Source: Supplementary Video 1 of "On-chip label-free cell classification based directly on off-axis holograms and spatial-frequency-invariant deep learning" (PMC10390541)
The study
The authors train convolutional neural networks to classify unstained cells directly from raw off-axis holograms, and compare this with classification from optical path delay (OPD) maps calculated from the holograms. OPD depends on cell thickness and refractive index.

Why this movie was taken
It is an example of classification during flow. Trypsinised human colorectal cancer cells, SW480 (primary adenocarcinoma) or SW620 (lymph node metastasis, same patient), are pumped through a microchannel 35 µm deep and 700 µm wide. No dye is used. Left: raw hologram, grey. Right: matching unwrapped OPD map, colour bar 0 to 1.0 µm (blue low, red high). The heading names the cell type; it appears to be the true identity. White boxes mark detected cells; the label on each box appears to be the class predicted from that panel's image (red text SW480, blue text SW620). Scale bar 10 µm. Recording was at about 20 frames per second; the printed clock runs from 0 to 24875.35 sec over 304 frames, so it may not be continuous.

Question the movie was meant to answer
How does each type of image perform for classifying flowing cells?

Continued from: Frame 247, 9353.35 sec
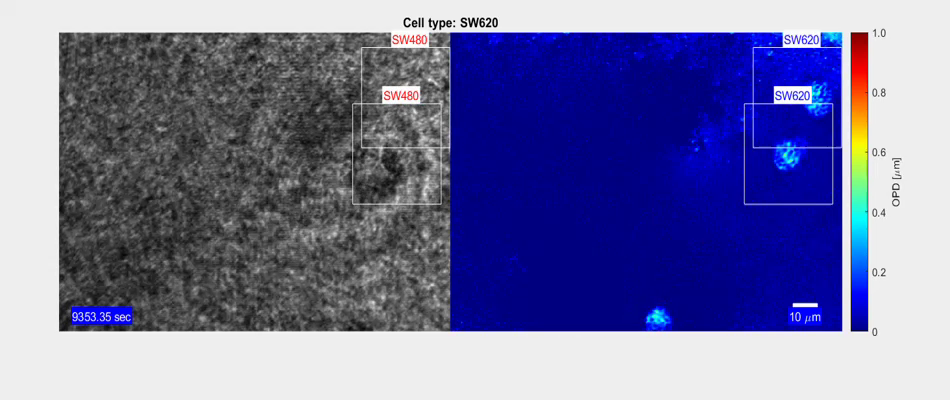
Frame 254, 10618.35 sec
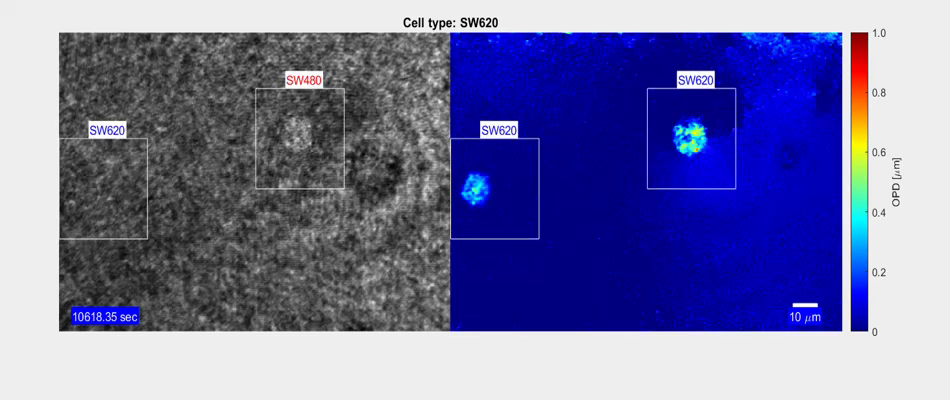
The flow leaves the trio nearly still, then replaces it with two separate SW620 cells almost 90 µm apart, which are probably the same pair throughout because they shift together by 12–15 µm and then barely move. The smaller, about 10–12 µm, keeps a modest OPD of 0.3–0.5 µm, and both networks call it SW620. The larger, about 13 × 15 µm, changes from a fairly even 0.35–0.5 µm map to a patchy one with spots near 0.75 µm or more, and then falls back somewhat. Its size scarcely alters, so real mass gain is unlikely; focus or phase recovery probably changed, although organelles could add some granularity.

The OPD network wrongly calls this cell SW480 while its map is even, then SW620 once patchy. Its size is between that of the compact cells and the larger SW480 cells, so texture or a slight change in apparent outline could tip the answer; peak OPD does not explain it. The hologram network goes from SW480 to SW620 and back, the last switch while the cell is plainly visible and nearly still. It also calls the trio's boxed cells SW620 throughout this stretch, beside an unchanged dark patch, so local background alone does not fix its errors.

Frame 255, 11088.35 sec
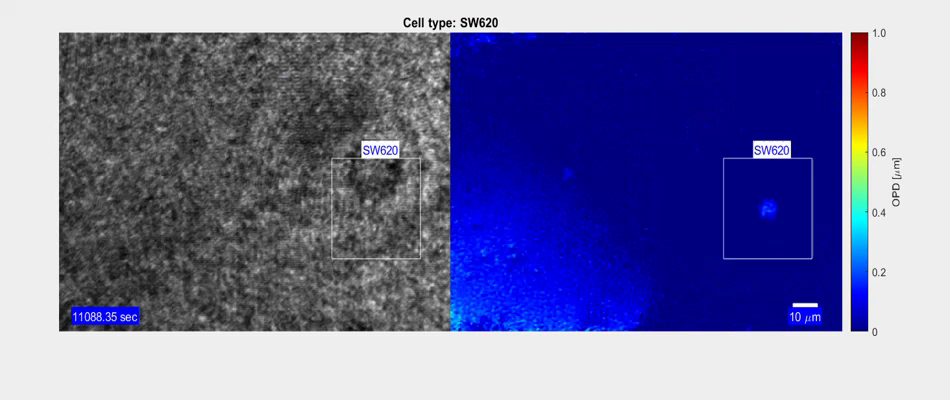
The flow clears the previous pair and leaves one small SW620-labelled body, almost certainly a different object, since in laminar flow the larger cell would have had to drift about 30 µm sideways and the smaller one more than 100 µm. This body spans only about 7–9 µm and reaches roughly 0.2–0.3 µm, so it may be a cell fragment or apoptotic body. However, a broad haze covers one corner while the rest of the map sits at the bottom of the scale. A tilted or shifted phase baseline could produce both, cutting off a cell's thin rim and making it look smaller and more dilute. I would not infer lost mass, or read the haze as leaked cytoplasm.

A fainter speck a few micrometres wide is probably debris or a vesicle, and it is left unboxed.

Both networks answer SW620. The hologram network does so with the stationary dark patch inside its box and no obvious cell outline, further weakening that patch as a fixed cause of SW480 errors.

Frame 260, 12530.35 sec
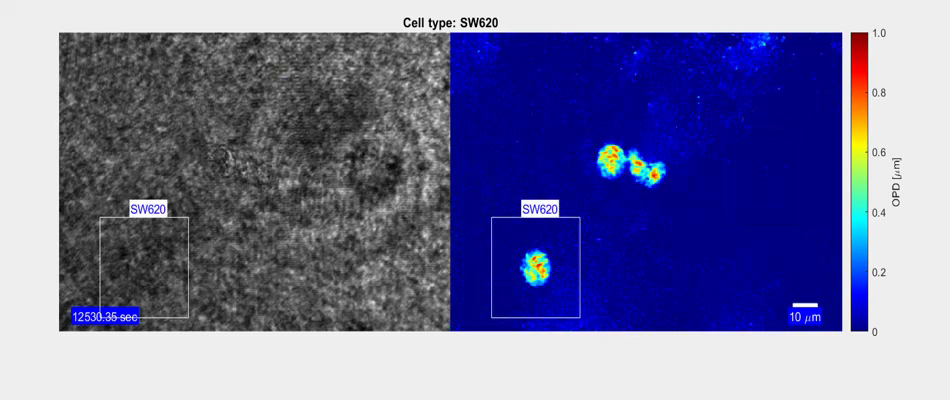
The flow carries the small SW620 body about 12 µm along, then nearly stops before other cells replace it. In the hologram this body shows a ringed outline about 10 µm across, wider than its faint OPD spot, so it is more likely a defocused whole cell than the fragment I suggested.

The current boxed cell, about 12 × 14 µm, and an unboxed chain barely move. Their OPD falls together from about 0.85–0.9 µm to 0.5–0.65 µm, then recovers. Separate cells are unlikely to lose and regain dry mass in step, so phase recovery or focus probably shifted.

In the chain, a rounded cell meets a two-lobed body through a narrow, low-OPD neck. Incomplete dissociation by trypsin could leave such a cluster; the small lobes could also be daughter cells or fragments of a dying one. Near-stillness cannot prove attachment.

Both networks call the boxed cell SW620 throughout, despite the OPD swing, and neither labels the chain.

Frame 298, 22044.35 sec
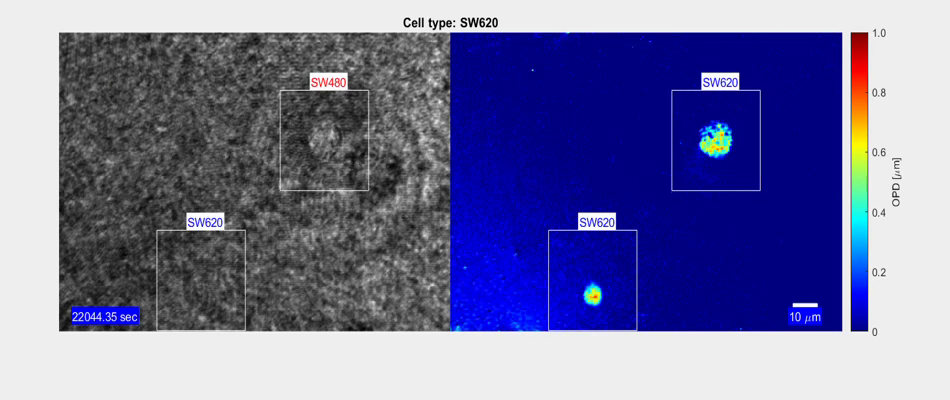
The flow clears the cluster and brings mostly different, single SW620 cells, well rounded at about 9–14 µm with OPD mostly 0.2–0.65 µm. It still comes in pulses and sometimes reverses: two cells more than 100 µm apart advance about 5 µm and then drift back 5–6 µm together, as small pressure shifts would cause. During that drift one of them rises to about 0.85 µm while its outline holds, so phase recovery probably changed rather than dry mass.

One larger oval cell, about 15 × 17 µm, reaches only 0.3–0.6 µm; it could be late in the cell cycle or swollen, but a flat map cannot show which. Both networks call it SW480 in most pictures, plausibly because its size resembles that line, but each also answers SW620 for it without any clear change in the cell. Its map is patchy, so patchiness does not force the OPD network to SW620.

The current pair contrasts sharply: a round cell of about 13–14 µm, and a body only 7–9 µm across reaching about 0.8 µm. If the small body is roughly spherical, that OPD implies unusually dense contents, as in a shrinking apoptotic cell or fragment, though baseline error could trim its rim. The OPD network calls both SW620.

The hologram network miscalls the plainly visible larger cell SW480, as it mostly did a ringed cell earlier, so weak signal alone does not explain its errors.

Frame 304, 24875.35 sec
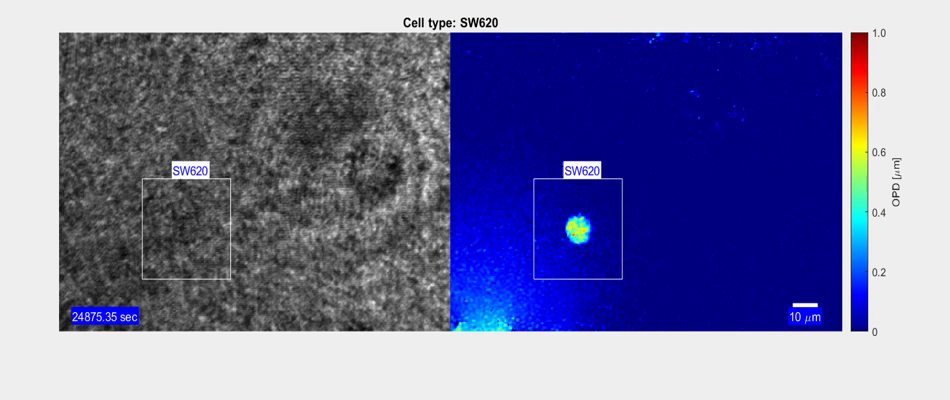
The flow clears the contrasting pair and leaves one SW620 cell of about 10 × 12 µm, well rounded as expected after detachment. It moves about 17 µm along the channel, then only creeps 1–2 µm forward and back, so flow nearly stalls and slightly reverses, as small pressure shifts would cause. Once nearly stalled, it keeps its outline while OPD dips to about 0.25–0.4 µm, then recovers to 0.45–0.7 µm, which favours unstable phase recovery over loss and regain of dry mass. The corner haze brightens far from the cell, again fitting a baseline error rather than leakage.

This cell could be the earlier small dense body, although a sideways shift makes a different cell likelier. If it is the same, the apoptotic reading was wrong.

Both networks call this cell SW620 throughout. Before the larger cell left, the hologram network corrected its call to SW620 although that cell barely changed. Here the OPD network's calls are steadier, but its earlier SW620 errors on SW480 cells mean this steadiness cannot prove better recognition.

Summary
Trypsin frees SW480 and SW620 cells from their neighbours and substrate, and cortical tension probably rounds them. Flow carries them through the channel, where OPD reports thickness and refractive index, and its area sum approximates dry mass. SW480 cells come first: a pair (0 sec), then single cells about 12–17 µm across, each tracked over many pictures, lobed or elongated bodies (186.13), and one slightly oval cell, about 17 × 20 µm (194.47–759.31). A granular cell (848.87) stays nearly still while its OPD map changes abruptly, and another crosses the field. SW620 cells follow (1980.35 onward), mostly about 9–14 µm with patchier OPD, often 0.2–0.65 µm. They arrive in flow pulses, slow, and sometimes drift back. A two-lobed body before 3823.69 resolves into two separate cells; no division or lysis is seen. Rapid OPD changes mostly reflect phase recovery, since outlines hold. The printed clock's steps lengthen evenly while early cells keep nearly equal steps, so it probably sums times; the run is much shorter than 24875 sec.

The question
The movie answers this only partly. Counting labelled boxes, the hologram network is right in about 83% for SW480 and 72% for SW620, and the OPD network in about 69% and 96%. Overall they are similar, near 80%. These are repeated views of a few dozen cells at most, so they are not accuracies. The OPD network's answers follow apparent size: nearly all cells smaller than about 14 µm in equivalent diameter are called SW620, whichever line they belong to, and most above 15 µm SW480. The hologram network often changes its answer while a cell hardly changes (349.34, 9353.35), suggesting dependence on background or weak fringes. Each line was also filmed against different backgrounds, and both networks name a cell type for two boxes without a visible cell. Independent, blinded, mixed-cell tests are needed.

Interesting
1. SW620 cells look smaller and optically weaker than SW480 cells (compare 349.34 with 24875.35). Another study also measured detached SW620 cells as smaller, 14.4 against 16.9 µm (PMC6473482). I am moderately confident about size, although weak OPD can trim a rim, and not confident about density, because one SW620 cell swings between about 0.6 and 0.9 µm before 5698.35. If the OPD network mainly reads size, size-matched cells of both lines in one run should remove most of its success.

2. SW480 cells vary within the line: summed OPD differs nearly twofold among early round cells, and one cell before 116.97 reaches only 0.4–0.55 µm beside a dense companion. Cell-cycle stage could explain the first; membrane leakage or defocus the second. Confidence is low to moderate; DNA staining, propidium iodide and refocusing alongside OPD would separate these.

3. Some SW620 cells have projections or lobes: one projection persists through an OPD drop (5698.35), and a chain with a narrow neck keeps its form in successive pictures (12530.35). These may be blebs, apoptotic fragments, incomplete dissociation or late division. The pair that separated earlier shows that lobes can also be overlap. Membrane, DNA, annexin V and E-cadherin labels, with varied trypsin exposure, would help.

